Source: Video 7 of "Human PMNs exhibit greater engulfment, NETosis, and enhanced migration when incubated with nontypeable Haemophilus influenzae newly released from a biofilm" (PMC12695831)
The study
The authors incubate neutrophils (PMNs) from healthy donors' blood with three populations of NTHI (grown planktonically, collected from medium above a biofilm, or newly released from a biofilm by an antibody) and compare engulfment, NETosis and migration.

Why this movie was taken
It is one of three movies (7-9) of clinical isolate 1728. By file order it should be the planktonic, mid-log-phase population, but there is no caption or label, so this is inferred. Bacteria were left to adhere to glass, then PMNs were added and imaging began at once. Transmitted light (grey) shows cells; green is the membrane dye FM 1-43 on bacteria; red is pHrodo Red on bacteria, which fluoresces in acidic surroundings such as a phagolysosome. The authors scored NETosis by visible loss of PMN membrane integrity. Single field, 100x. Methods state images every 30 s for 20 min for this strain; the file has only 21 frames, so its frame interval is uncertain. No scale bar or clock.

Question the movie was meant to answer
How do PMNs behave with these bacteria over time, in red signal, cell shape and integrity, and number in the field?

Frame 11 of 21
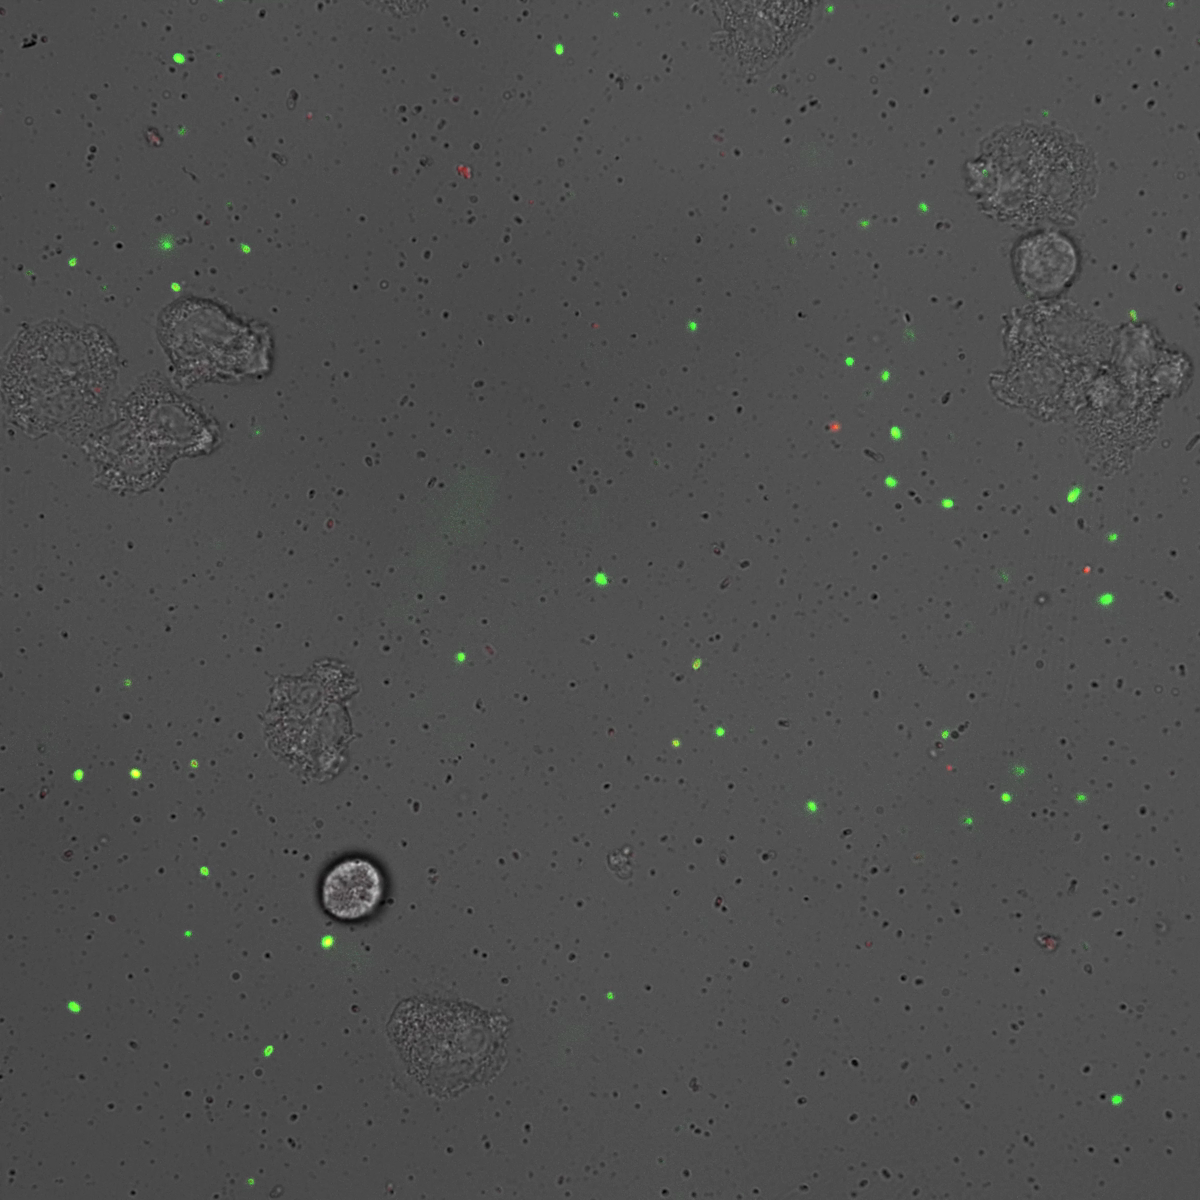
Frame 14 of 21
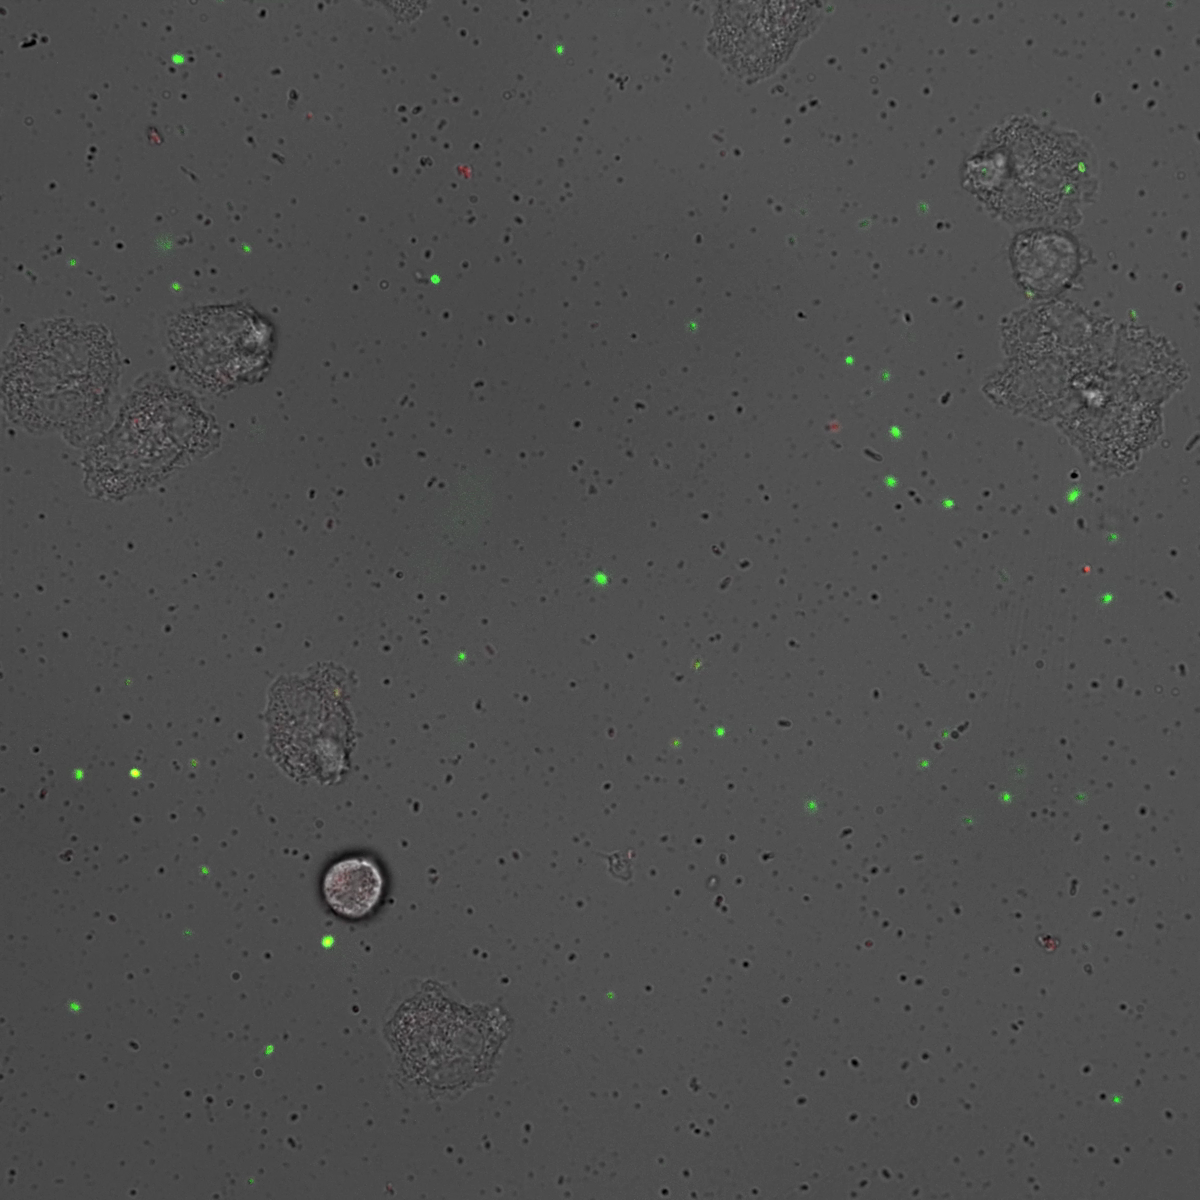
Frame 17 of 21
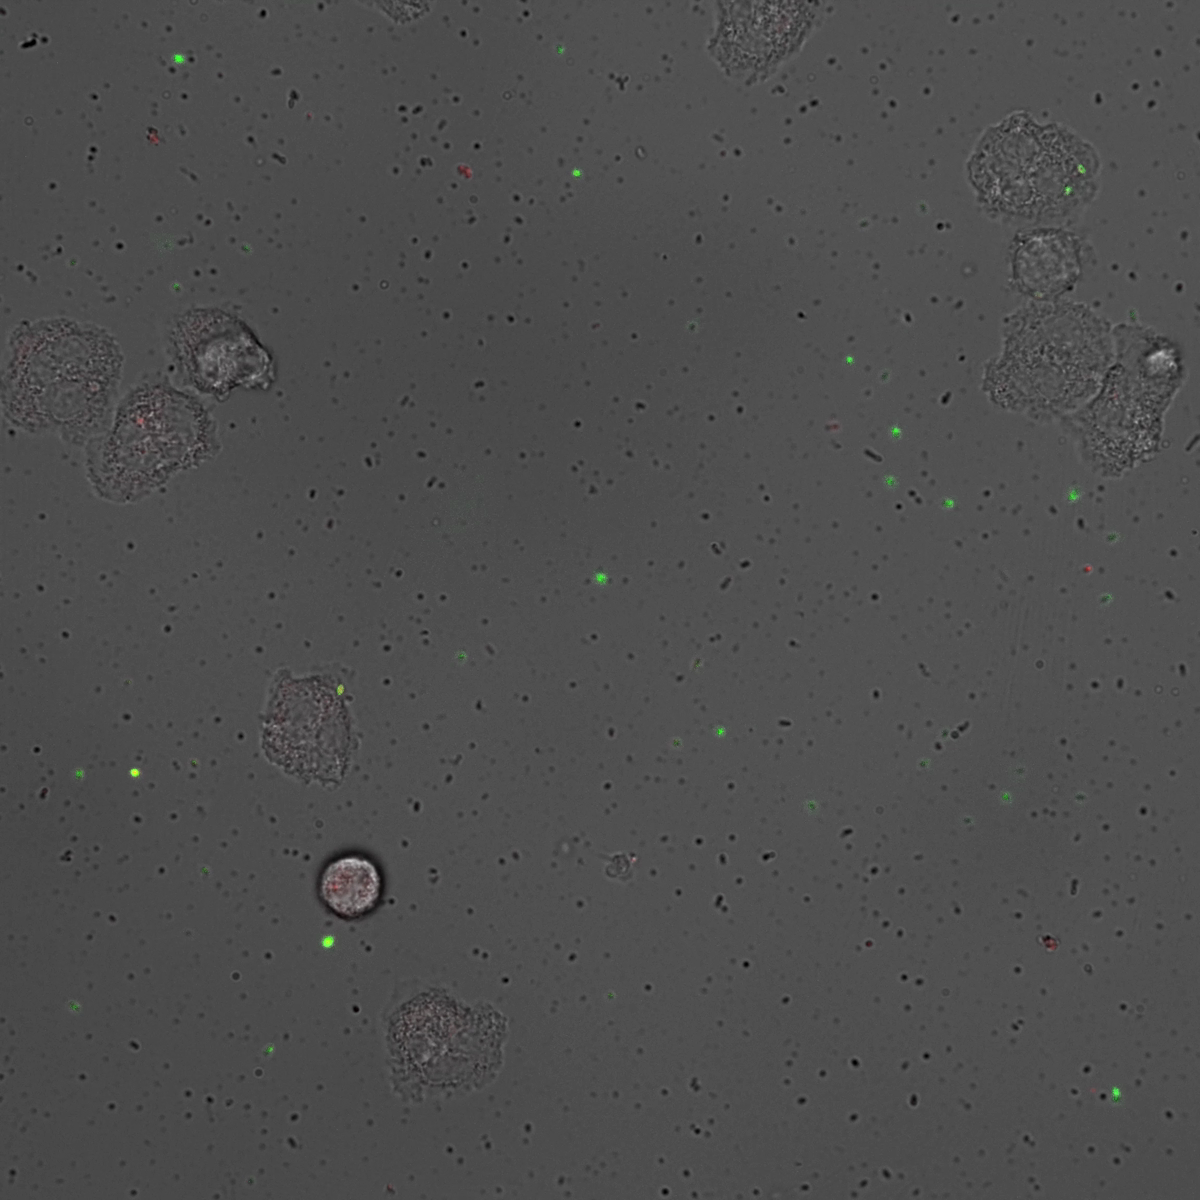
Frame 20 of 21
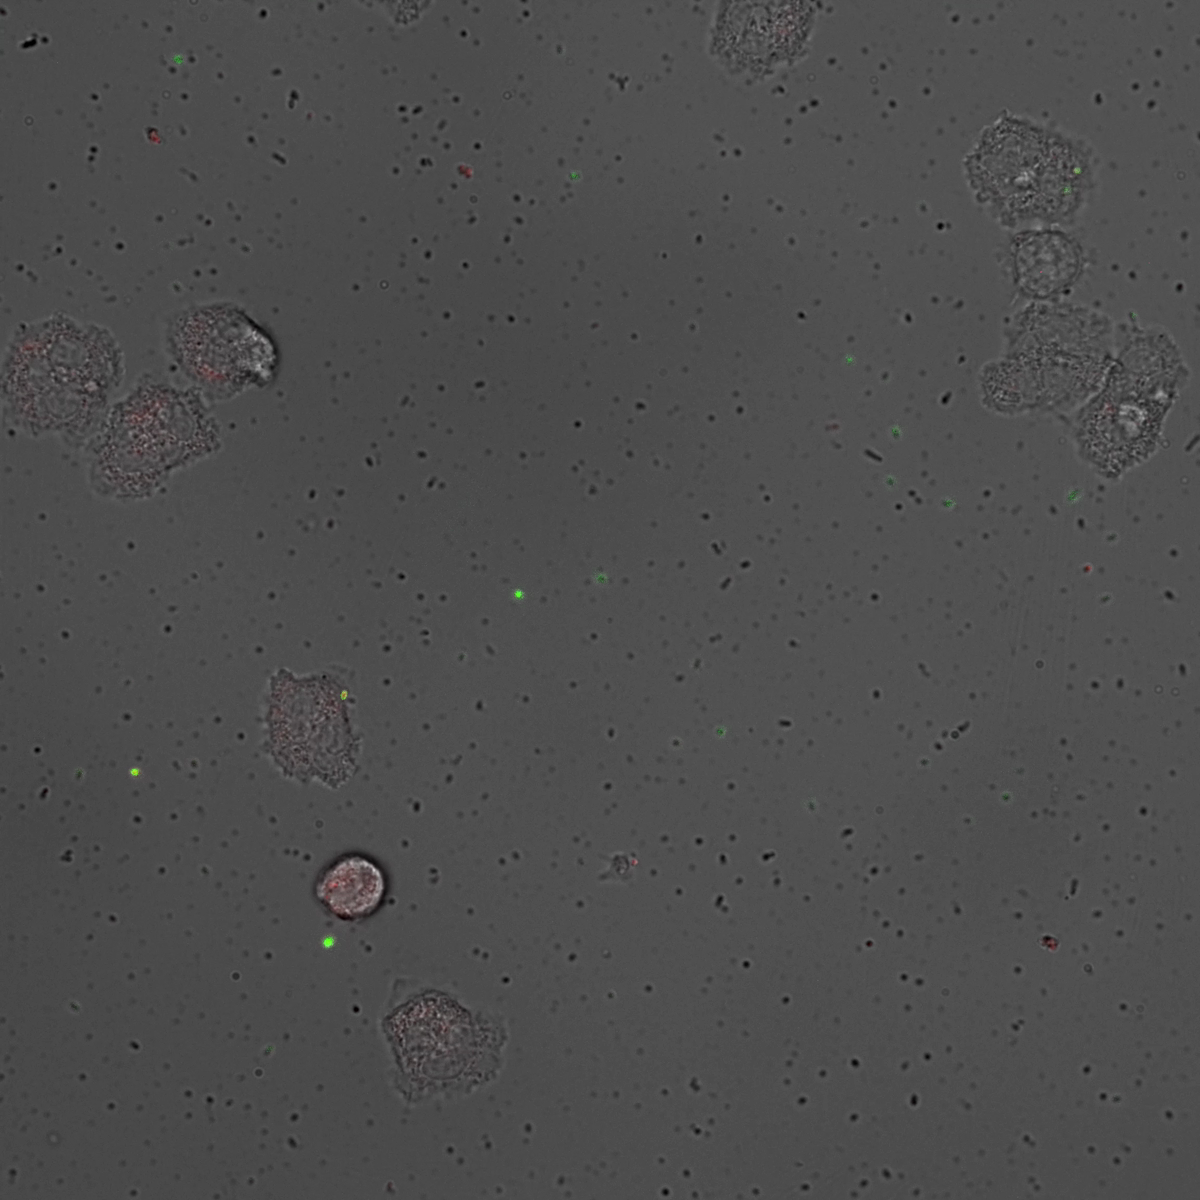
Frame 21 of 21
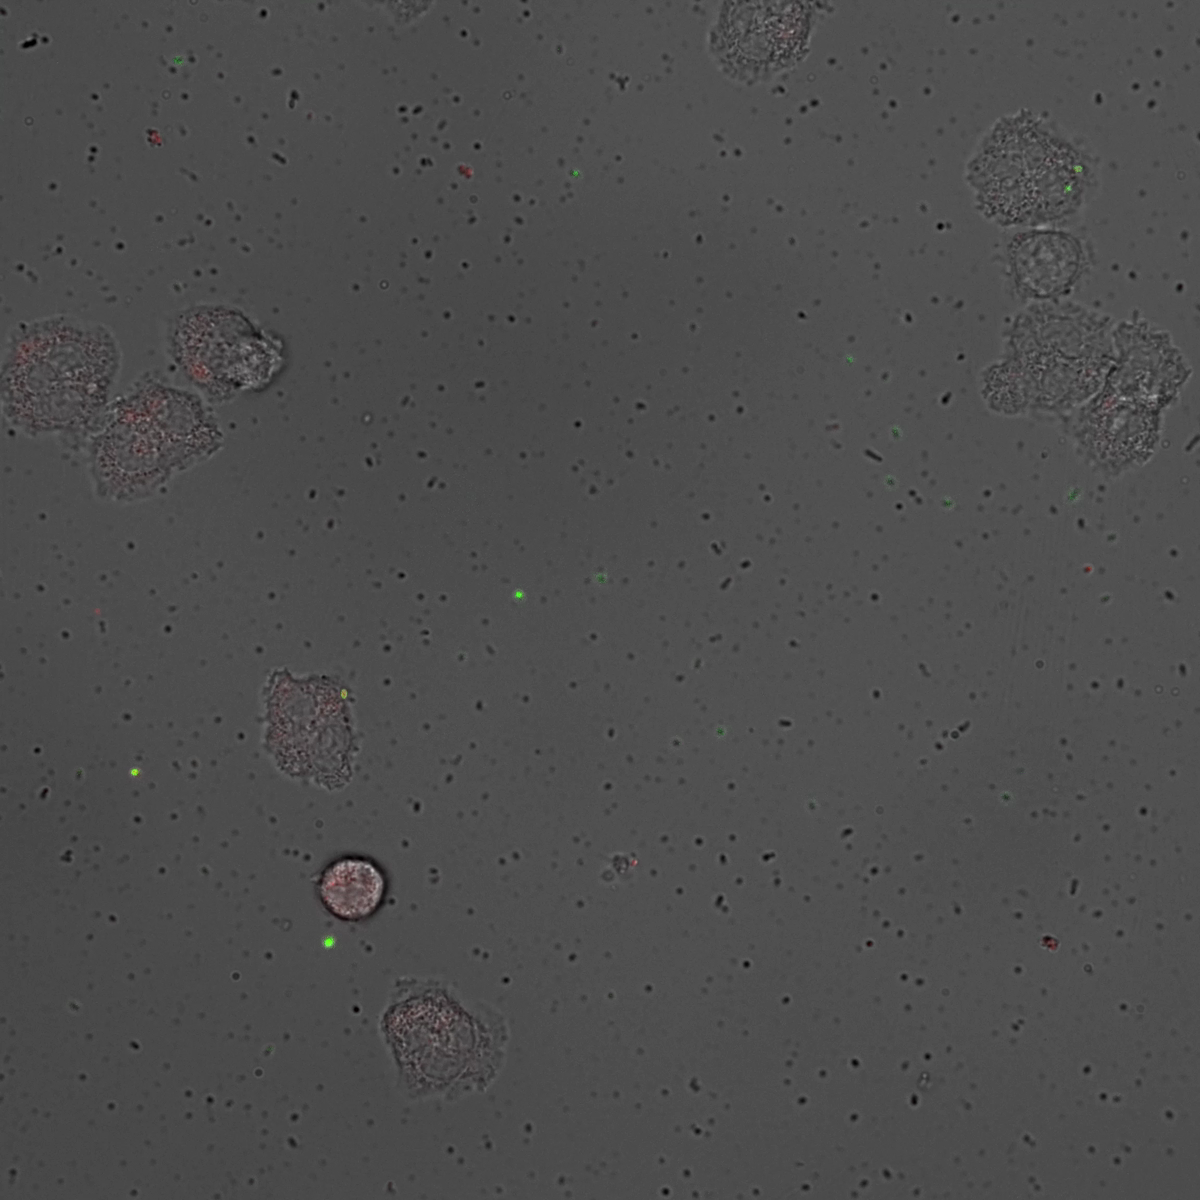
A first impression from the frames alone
Internal pHrodo specks build up without any visible labelled bacterium going in. Seen: specks are absent or sparse until about frame 12, then brighten, gather and multiply to frame 21, mostly around clearer areas that are probably nuclear lobes. Most free pHrodo-labelled bacteria fade over the same frames. Known: human neutrophil phagosomes can stay neutral to alkaline early because of the oxidative burst, so early acidification was not expected. Inference: the signal may come from granules or endocytic vesicles that took up dye shed by bacteria, from phagosomes with a weak burst, or from autofluorescence revealed by focal drift. If it is shed dye, pHrodo rise is a poor count of engulfment in this assay.

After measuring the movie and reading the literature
Neutrophils redden, often without visible bacterial entry
In this one movie six of ten measured neutrophils slowly fill with fine red specks from an acid-sensing dye, and in four of those six no bright labelled bacterium is seen to disappear into the cell, but the movie cannot tell dye uptake from swallowing of bacteria too dim to see.

The tests that would settle the cause cannot be run here: filtered supernatant from labelled bacteria, unlabelled bacteria, an uptake inhibitor, an oxidase inhibitor and z-stacks. What follows is therefore an observation with an open cause.

Seen: six of ten measured neutrophils redden. The rounded dome climbs smoothly from zero to 16.6 display units and five spread cells reach 2.7-4.8, while background stays at zero. The dome starts at frame 8 and the others at frames 13-16. Focus does not explain it. The specks are fine, red-only and leave pale, probably nuclear areas clear.

"No visible labelled bacterium going in" holds for four of the six, most cleanly for the dome. Two of those four lose a dim neighbour, and one gains a compact red spot that may be a bacterium. It fails for two, which spread over bright labelled bacteria. Of the four cells that do not redden, one spread over two bright bacteria and a dimmer one and shows only faint specks late. Two of six against one of four is too few to link or unlink redness and visible bacteria. Worse, all six red cells are on the left and all four others on the right, and redness is uneven across the field in several movies.

Red specks appear in five of five other movies, enlarged in three. Two use a GFP strain without FM 1-43, so green-dye bleed-through is not the cause. Movie 3 has a cell with red and almost no green. But movies 1, 4 and 9 show labelled bacteria or green haze at cells that redden, which favours ordinary engulfment. Autofluorescence is unlikely given the flow control.

Two readings remain nearly level. Labelled material smaller than a bacterium may collect in acidic granules (0.42), which fits the many faint sources and the alkaline neutrophil phagosome (PMC6405516). Or cells may eat bacteria too dim to see (0.40): dark bodies outnumber coloured ones about 9-21 times.

The paper reports the reddening and takes it as engulfment; Figs 1, 2 and Supplementary Fig 1 were opened, Figs 3-5 were not. It says green subsided once bacteria were taken up, yet 99 of 100 green objects far from cells also lost half their signal, at the same median frame as those near cells. Here, then, fading alone does not show uptake. Dye-transfer searches found no precedent. This is a caution about reading one assay, not a new neutrophil behaviour.

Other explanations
1. Ordinary engulfment of dim or faded bacteria, then acidification and spread of label: about 0.40. For: the evidence listed against above, and dark bodies 45-90 px from E fall 14 to 10 over frames 9-21 (one cell, small numbers). Against: diffuse pattern, E/G contrast, alkaline-phagosome literature. 
2. Autofluorescence, including light-induced: about 0.08. Against: mean red 41.5 in movie 3 and 0.94 in main at the last frame; flow, PMNs without bacteria about 70 versus about 2,000 with planktonic 1728. No unlabelled-bacteria control, so activation-linked autofluorescence is not excluded. 
3. FM 1-43 bleed-through: about 0.02. Same specks in the GFP strain, 2 of 2 such movies opened (1, 3). 
4. Focus or display floor as main cause: about 0.08. A floor can set the apparent onset, and a round cell pools more depth, which may make E look earliest and brightest. 
5. Uneven field (a modifier, not a cause of the rise): all 6 reddened cells lie on the left and all 4 non-reddened on the right; region-level rho -0.63, p 0.027, includes non-cell regions; bacteria redder on the left in movies 8, 9, 1; in main, free red decays faster on the right (rho -0.53, n 39), although early main bacteria show no left-right colour gradient. This seriously weakens E versus G.

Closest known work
Nearest opened: PMC12695831 (source) - same red PMNs, read as engulfment. PMC6405516 (opened at passages) - human neutrophil phagosomes about pH 8.5 for up to 30 min, NOX2-dependent, with Candida and SNARF; explains why early pHrodo is unexpected, does not address dye transfer. Left as new: only the count that 4 of 6 reddened cells in one movie show no bright labelled entry, and that green fades as fast away from cells; the cause is not new knowledge because untested. Not opened: PMC4401748 (vacuolar pH about 9, abstract); PMC10143165 (NTHi shed vesicles, abstract). PMC4352936 opened by keyword, no match. Three searches on dye transfer or pHrodo without uptake showed no direct precedent; that is a thin search.

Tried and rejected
FM 1-43 bleed-through (GFP-strain movies 1 and 3 show the same). Focus drift as cause (E). Pure autofluorescence (unlikely, not excluded). Speck diameter: peaks merge, so 13-17 px (against 5.6 px for free bacteria) describes merged regions and is not used. Automatic segmentation merged cells and took in empty regions; in movie 4 it gave 0.11 at frame 18 although red cells are plain to see, so it fails its own positive control there and its movie 4 values are discarded. Fixed discs in movie 3 are non-monotonic as cells move (c1 33 to 12, c2 8 to 1.7) and are used only to frame 10.

